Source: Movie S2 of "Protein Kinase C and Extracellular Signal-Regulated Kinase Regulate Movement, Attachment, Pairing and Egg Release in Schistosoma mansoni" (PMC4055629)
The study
The authors examine where PKC and ERK are active in this parasitic blood fluke, and use drugs that alter these kinases to test what they do in live adult worms.

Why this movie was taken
It is part of the drug tests on whole adults. Male and female worms (Belo Horizonte strain), recovered from mice 40–42 days after infection, were placed as pairs in 24-well plates (3–6 pairs per well) in culture medium with serum at 37°C. Here they are in 50 µM U0126, a MEK inhibitor used to block ERK phosphorylation; the printed label reads "30min 50µM U0126", the time in drug, not a running clock. Single panel, colour video through a dissecting microscope; no fluorescent marker, so colours report nothing. Frame interval, real duration and scale are not given. The last frame is almost black.

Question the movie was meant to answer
How do adult worms that were placed in the well as pairs behave, individually and relative to their partners, after about 30 min in 50 µM U0126?

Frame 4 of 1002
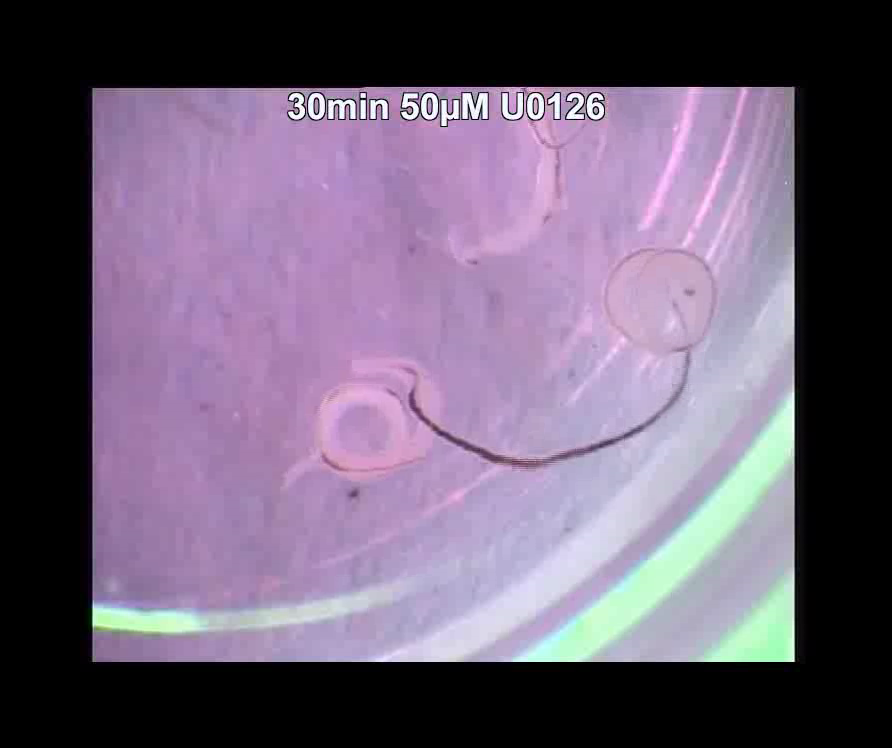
Adult *Schistosoma mansoni* normally live as couples. The broad, muscular male folds his body into a ventral groove, the gynecophoral canal, and holds the longer, slender female there. The hold depends on his body-wall muscle, nerves and suckers working together, and in other work continued pairing sustains the female's reproductive maturity (PMC6505934). U0126 blocks MEK, the kinase that phosphorylates ERK, so the experiment asks whether this pathway supports the worms' neuromuscular activity and grip on each other. Off-target effects at 50 µM remain possible.

After about 30 minutes in drug, at least one couple is no longer fully embraced. The pale, thick worm, probably the male, is curled into a tight ring, while a dark, thread-like female extends far outside him, with one end still at his body. Her darkness probably comes from blood pigment in her gut. Her thinner end reaches a rounded outline near the well wall. That outline has two offset rims, so it is probably another worm wound into a tight coil. Another pale worm lies in an open curve with a dark line along part of it, either a held female or its own gut.

One frame cannot show whether these worms are moving, separating or re-pairing, and there is no untreated comparison here.

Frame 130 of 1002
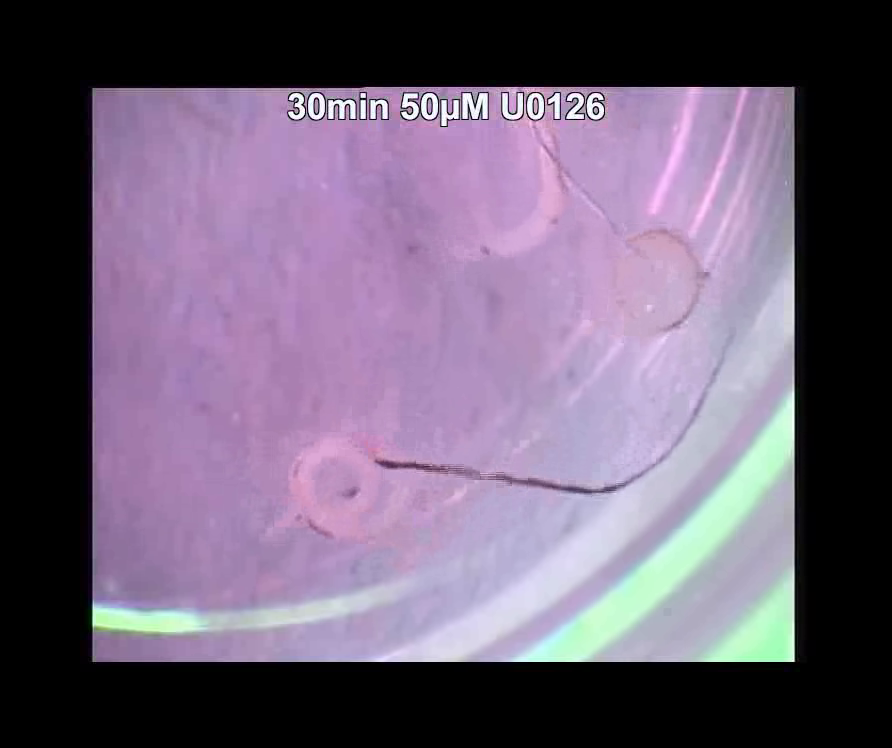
Both sexes keep their muscle contractility at this stage in U0126, so the loosened embrace is not simple paralysis. The male twice reaches out with one end of his body, loses his ring in a rapid twist, then coils again, having shifted enough that a stationary speck once outside his ring now lies within it. His partner's thick, dark end, probably the posterior, lies on his reaching end just behind its tip and swings with it each time, so he probably still holds her there, although the grip itself is not resolved. The rest of her length lies outside the canal, bending and straightening partly under her own power and partly, probably, because he drags her. After his twist her tail is left at the end of a faint, blurred stretch of him, then returns to the edge of his ring.

Her thin end swings away along the well wall while the rounded outline remains, so that outline is not her coil. It changes between one rim and two offset rims, as a separate coiled worm would. From the second couple, a slender thread now extends toward it, favouring a partly released female over a gut line. Whether MEK inhibition caused this loosening cannot be judged without untreated worms.

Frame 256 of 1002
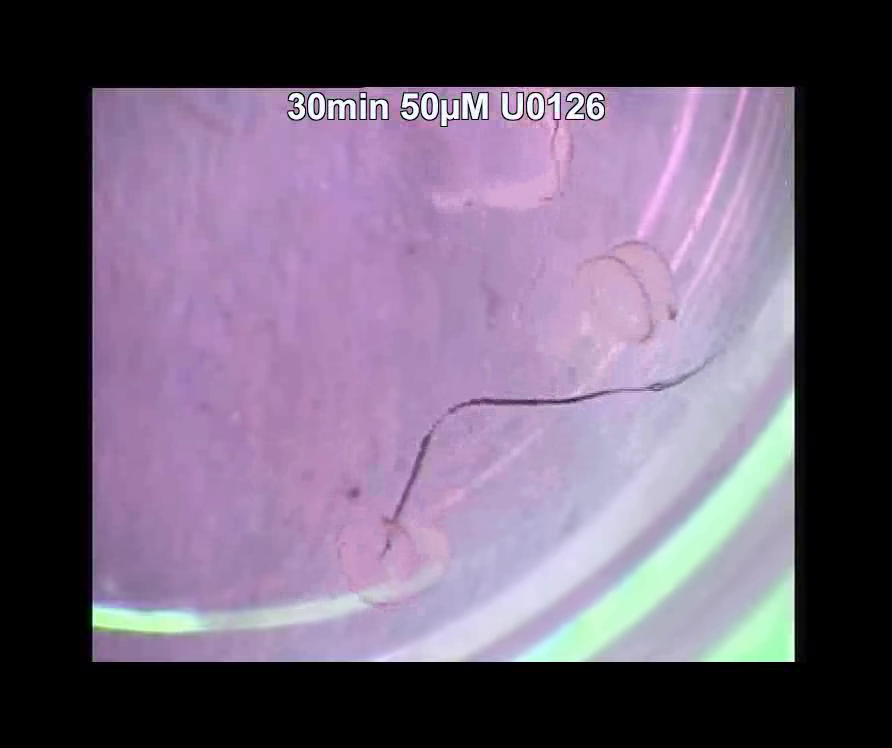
Neuromuscular drive stays strong in the drug, but it does not restore the full embrace. The first male partly uncoils, reaching out with one end, then winds up again into overlapping loops. The female's thick end again rides on his reaching end, just behind its tip, and is carried back as he recoils, finally overlapping his coil. Over these cycles he works his way toward the well wall, leaving the stationary speck outside his ring again. Most of her body bends in changing waves and arches well away from him. Some of these bends arise far from his body, so her own muscle probably contributes as well as his pulling. The pair thus stays linked at her tail, though whether he is gripping or merely entangling her is unresolved.

The neighbouring coiled worm, probably a male, repeatedly shifts between one ring and two offset loops, so it is motile too. In the second couple, the thread no longer reaches that coil and lies close along the pale worm, now sharply bent.

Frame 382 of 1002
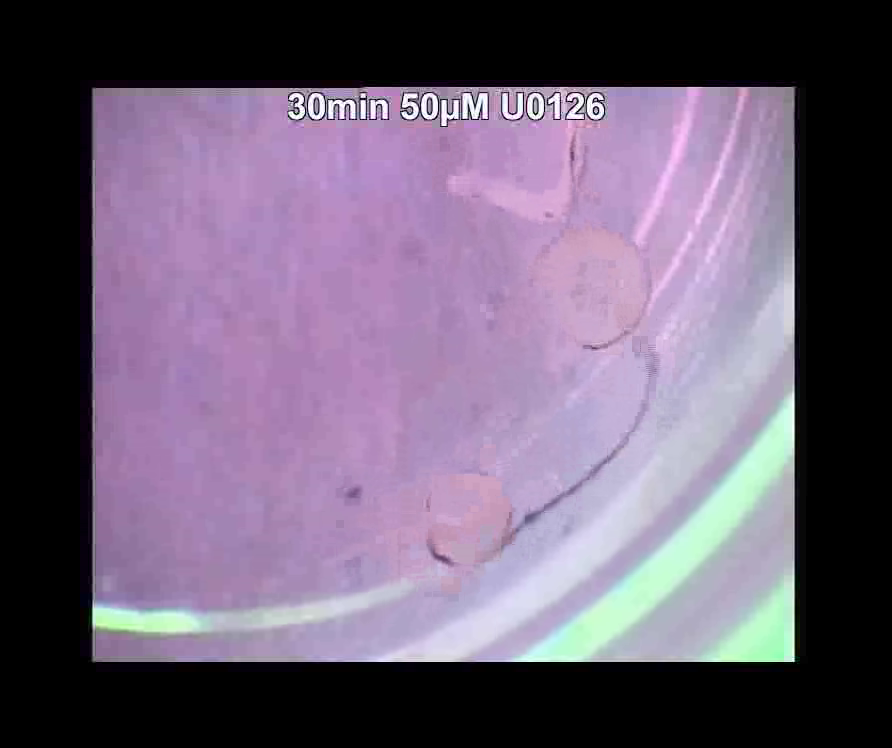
The first female now seems only loosely attached to her partner. Large bends pass along her body. Her thick end then slips across his coil, at one point jutting past it as an apparently free tip, and swings to his other side. He shifts along the well wall, away from the stationary speck, and tightens into a compact ring. Her dark tail ends up reaching past or under him, with a dark segment at his far edge. He may be coiling around her again, but overlap alone does not prove a grip.

Her thin, probably anterior end curls back from the wall and stays beside the neighbouring coiled worm. This may be searching or chance contact, as sucker attachment is not resolved. That worm has a dark strand ending at its margin, so it may hold a female of its own.

In the second couple, the thread briefly extends and then returns alongside the pale worm, so partial release can reverse. Motility clearly persists in the drug, while coordination between partners appears weak.

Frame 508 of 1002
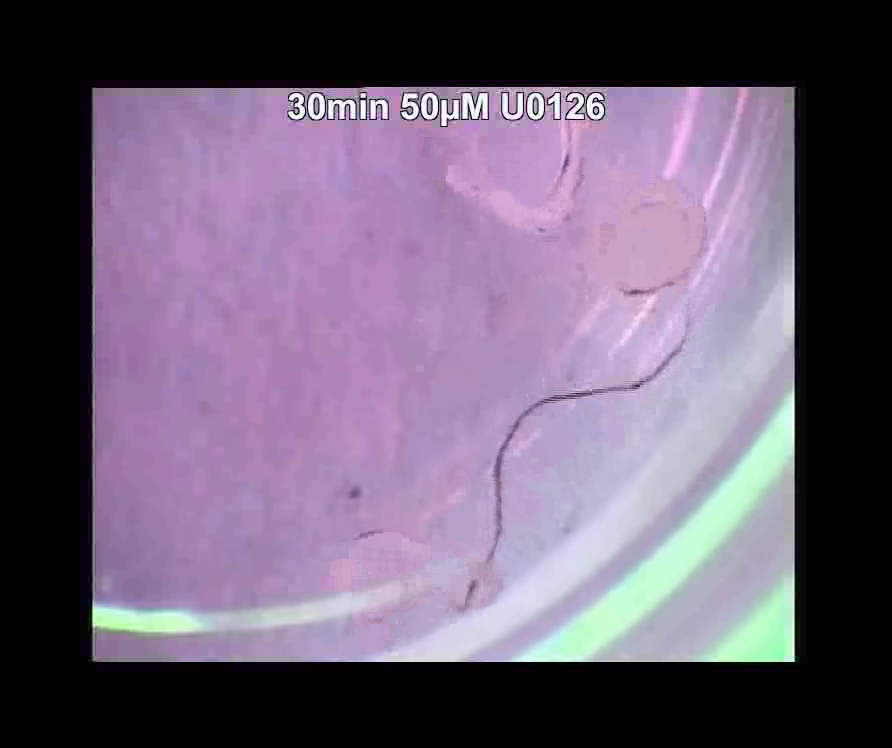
The couple fails to re-form its embrace: the male's tight coil opens almost at once, and the female's thick tail slips out as a hooked, free-looking tip. Just before this, the dark segment at his far edge briefly runs continuously into her body along the rim of his coil, and it vanishes as her tip withdraws. It was therefore probably her tail, held or trapped for a moment against him. He sprawls into blurred, shifting loops by the well wall. Her tail then lies across him, slides along him and finally crosses only a small part of his body while the rest extends away. Both worms therefore generate strong muscle contraction, but his coiling no longer encloses her, probably a failure of coordinated grip rather than of power. A separate dark line that he shows later, well apart from her tail, is more likely his own gut or body edge.

She straightens, then bends into an S. Her thin end stays near the neighbouring coiled worm as it shifts along the wall, though a gap opens at times, so firm attachment is doubtful. The second couple relaxes from a sharp bend to a curve, its dark thread still alongside.

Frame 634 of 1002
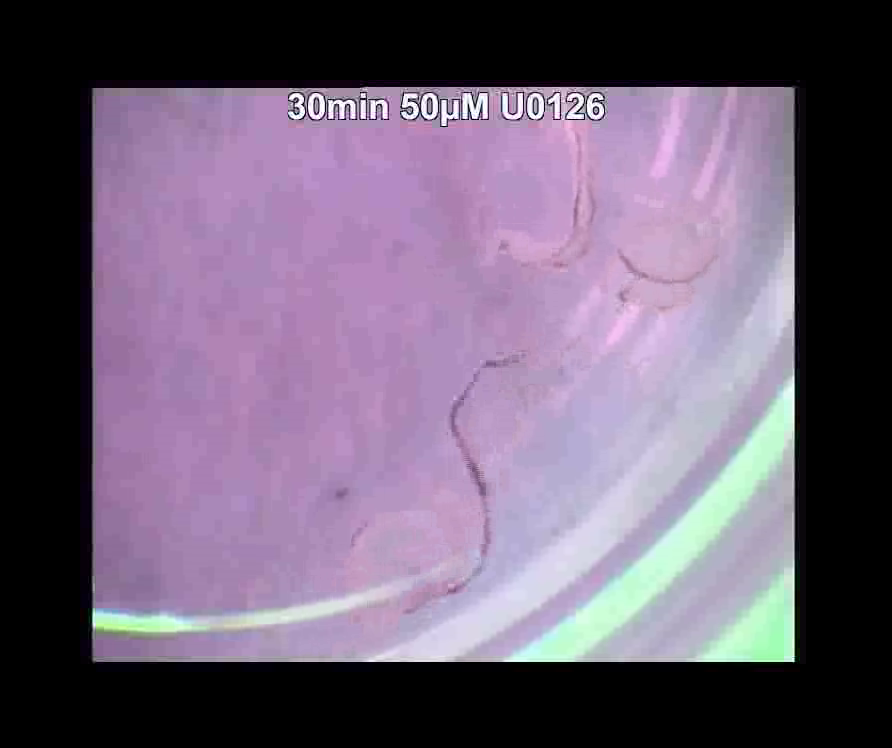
The first female's muscles keep generating varied, probably self-driven movements, but these bring neither a firm hold on a neighbour nor a return to her mate's canal. Her thin end leaves the neighbouring coiled worm, arches down toward the well wall, swings back close to that worm, then withdraws, which argues against lasting sucker attachment. As it withdraws, her front curls back on itself into a tight, small loop, so her dark length looks shorter while the rest of her is nearly straight. The loop then comes undone and she bends into an S. Local contraction near her front end, on one side of the body, probably makes this curl.

Her partner changes between sprawling loops and a loose oval, staying beside the wall. Her tail slides over him, juts past, then bends along his edge, so contact continues without visible enclosure.

The neighbouring worm forms a compact disc, then opens into two loops with a dark line along one margin, either a held female or its gut. The second couple changes only modestly, its dark thread still alongside, so looseness differs between worms sharing the same drug.

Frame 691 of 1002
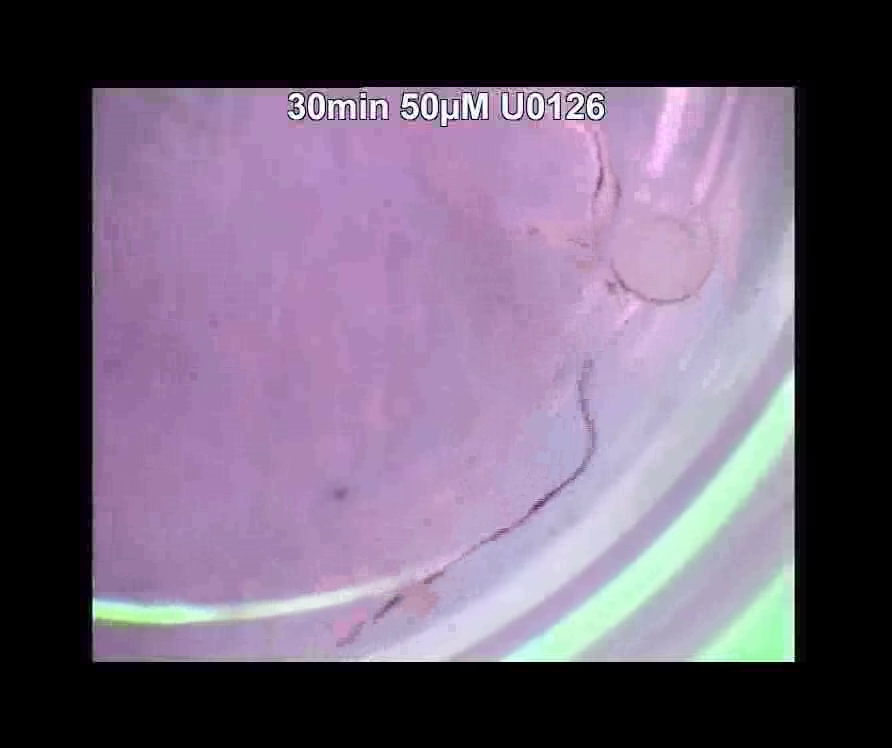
The first female still drives her whole body through large, probably self-generated bends, and she swings out toward the well wall instead of returning to her mate's canal. Her S-bend gives way to a nearly straight body with a sharp kink near the thin end. That kink folds and reopens, and her midbody then bows toward the wall. Longitudinal muscle contracting more on one side than the other could do this, although pulling at her tail may add to it. Her thin end again points toward the neighbouring coiled worm without clear attachment.

Her mate changes from an oval to a sprawl, briefly rounds up, and is then reduced to faint pale patches beside her tail, so he is too poorly resolved to judge his grip. Her tail now lies straight across that area, no longer hooked along his edge.

The neighbouring worm merges its two loops into one outline, which lengthens and rounds again. The second couple's curve shifts up against it, the dark thread still mostly alongside the pale worm. This proximity may be simple crowding, not a change of partner.

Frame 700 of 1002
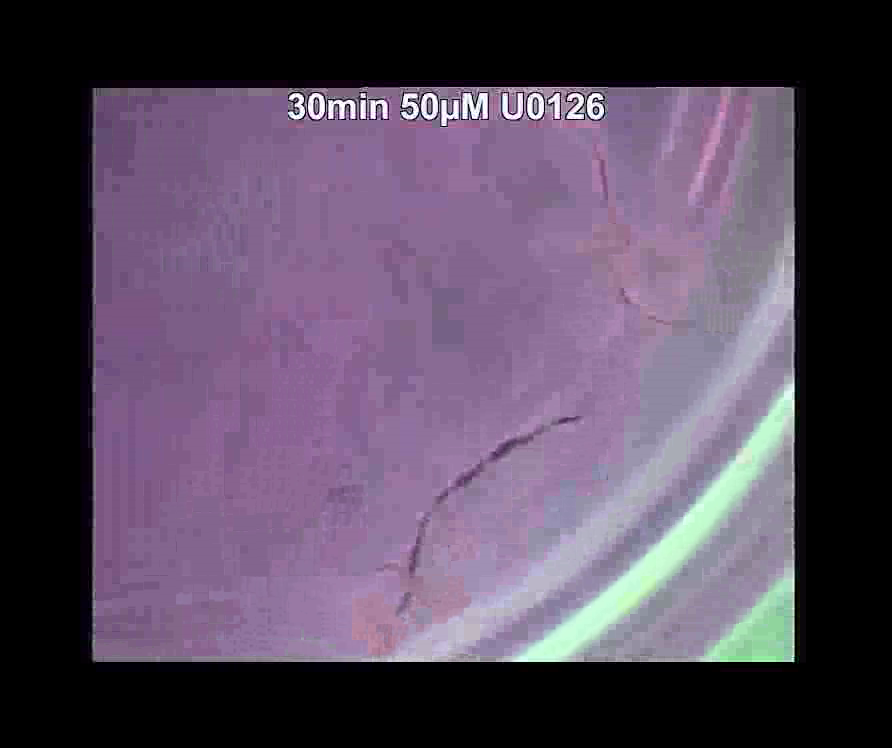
The first female reverses her body curve within a few frames, showing that her neuromuscular system can still switch contraction quickly from one side to the other in U0126. Her bow toward the well wall passes through a shallow S, straightens, and becomes an arch facing away from it. The intermediate S suggests a bending wave of alternating longitudinal muscle contraction along her own body, more than simple pulling at her tail. Her thin end swings down and away from the neighbouring coiled worm, further evidence against attachment. Her dark length looks shorter by the end, from contraction or tilting out of view.

Her mate becomes visible again as two pale lobes flanking her tail. He may be loosely clasping it or simply lying beneath it, but most of her remains outside any embrace.

The neighbouring worm stays rounded, with the dark line along its margin, and the second couple remains beside it. The dimming and coarse blocks in this last frame make finer changes in their outlines unreliable.

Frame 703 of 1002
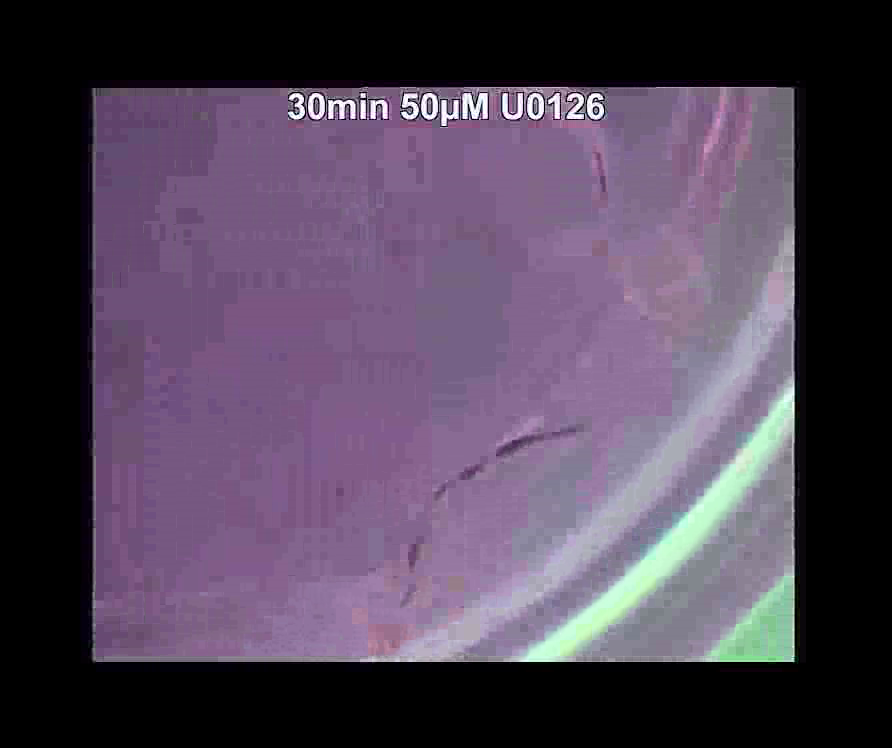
The first female holds the arch she had just formed, with her dark front portion dipping only slightly toward the well wall and her tail still over her mate's position. Over just three frames, this could be a brief hold between bends or the slow start of another. It does not indicate paralysis, given how quickly she reversed her curve just before.

Her dark line now looks broken, but image blocking is erasing fine detail, so the gaps should not be read as gut contents moving or as local constrictions. The same loss could hide her thinner, paler front end, which weakens my earlier suggestion that she had contracted.

Her mate's two lobes fade to patches beside her tail, leaving the possible loose clasp unsupported. The neighbouring worm's outline and marginal dark line also fade, so neither its posture nor any change in pairing can be judged here.

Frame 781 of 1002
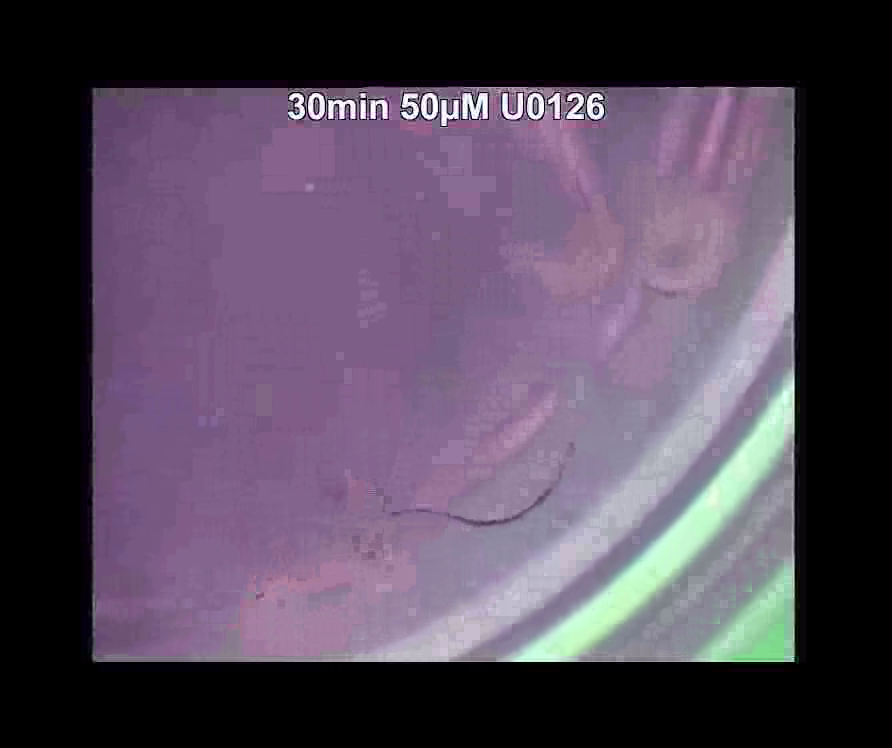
The first female reverses her bend again: from the arch facing away from the well wall, her front portion swings down, her body bows deeply toward the wall, then eases into a shallow S. Alternating contraction of longitudinal muscle on her two sides probably drives this, so neuromuscular activity persists in U0126. Image blocking hides her midbody during the swing, so its path is uncertain. One or two short dark limbs stand up near her tail while the rest of her bows. They are probably the sides of a sharp fold in her hind body, with its crest lost to blocking.

Her mate rounds into a compact ring close to her tail, then opens into an elongated sprawl. Her visible dark line ends beside him without clear enclosure, again suggesting that his coiling is not working as an embrace, although a slight grip cannot be excluded.

The second couple's pale worm curls one end into a hook beside the neighbouring coiled worm, which stays rounded. The thread that lay along it fades, but in these degraded frames that does not show separation.

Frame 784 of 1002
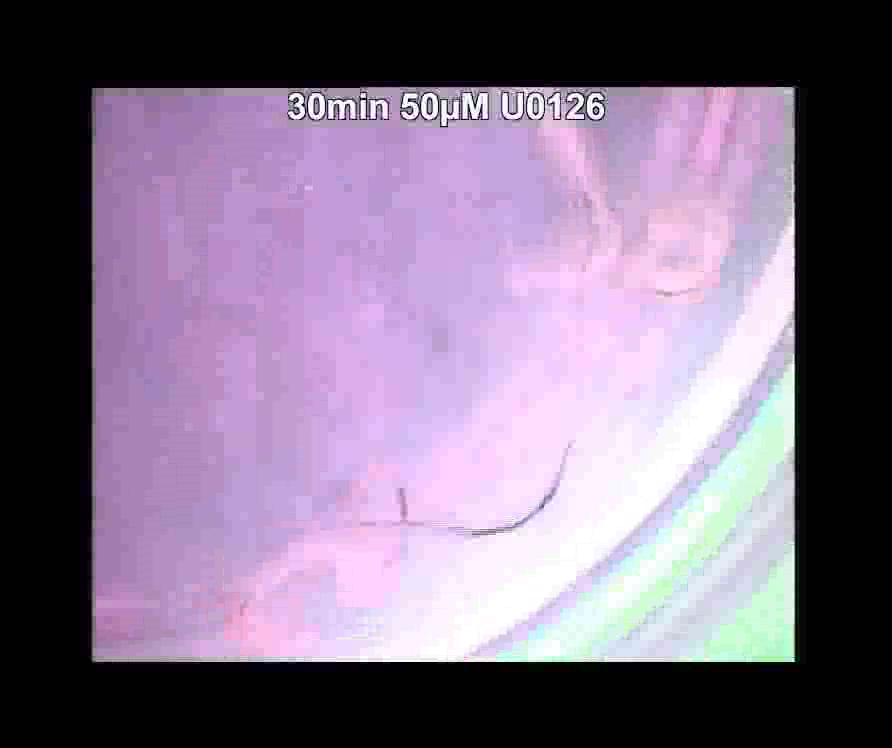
The first female almost holds the posture of her front half, which still curves up from the well wall, while her midbody sags slightly further toward it. Over so few frames this is probably a brief hold or slow stretch between bends, not loss of muscle drive.

Most of the change is in her hind body, beside the male. The short dark limb persists and tilts from leaning to upright, and a small closed loop beside it is visible briefly and then lost. She is therefore probably throwing this part of her body into a tight fold or loop, although blocking still hides how its pieces connect. Her mate stays in an open arch beneath and beyond this region, so she probably flexes against him without being enclosed.

In the second couple, the dark thread reappears along the pale worm near its bend, so its earlier fading was not separation. The neighbouring worm stays rounded. The sudden brightening is a lighting or exposure change, so the worms' paler look is not a drug effect.

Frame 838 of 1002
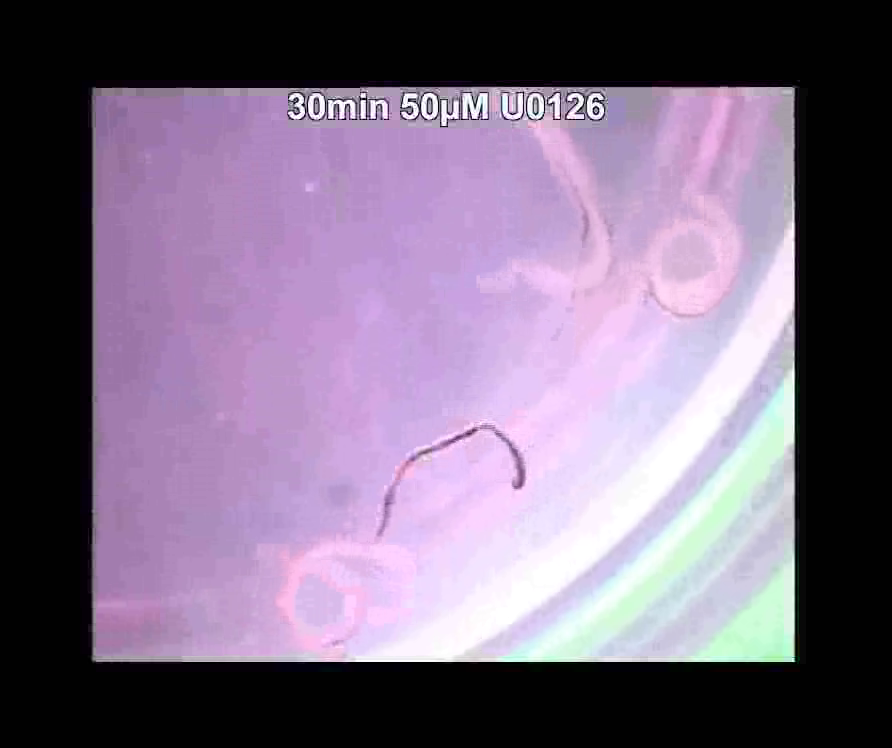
The first female sends a bending wave along her body, probably by shifting longitudinal muscle contraction from one side to the other, so her motor control still works in U0126. She first throws her hind body into an open loop that crosses itself close to the male, and this soon comes undone. Her bow toward the well wall tightens into a U, sharpens into a kink as it moves away from her mate, then gives way to an arch that she nearly holds. As the kink forms, the short dark limb near the male joins her line over a crest, so it is the rear part of her own body. Her free end now looks thick, blunt and hooked, so it may be folded back, or I may have misassigned her head and tail.

Her mate rolls one end into a tight spiral, unrolls it until it meets her near end, then coils beside her. That end stops at his edge, with most of her still outside: contact without a re-formed embrace.

In the second couple, the pale worm extends its hooked end, its dark thread still alongside. The neighbouring worm stays coiled as a ring.

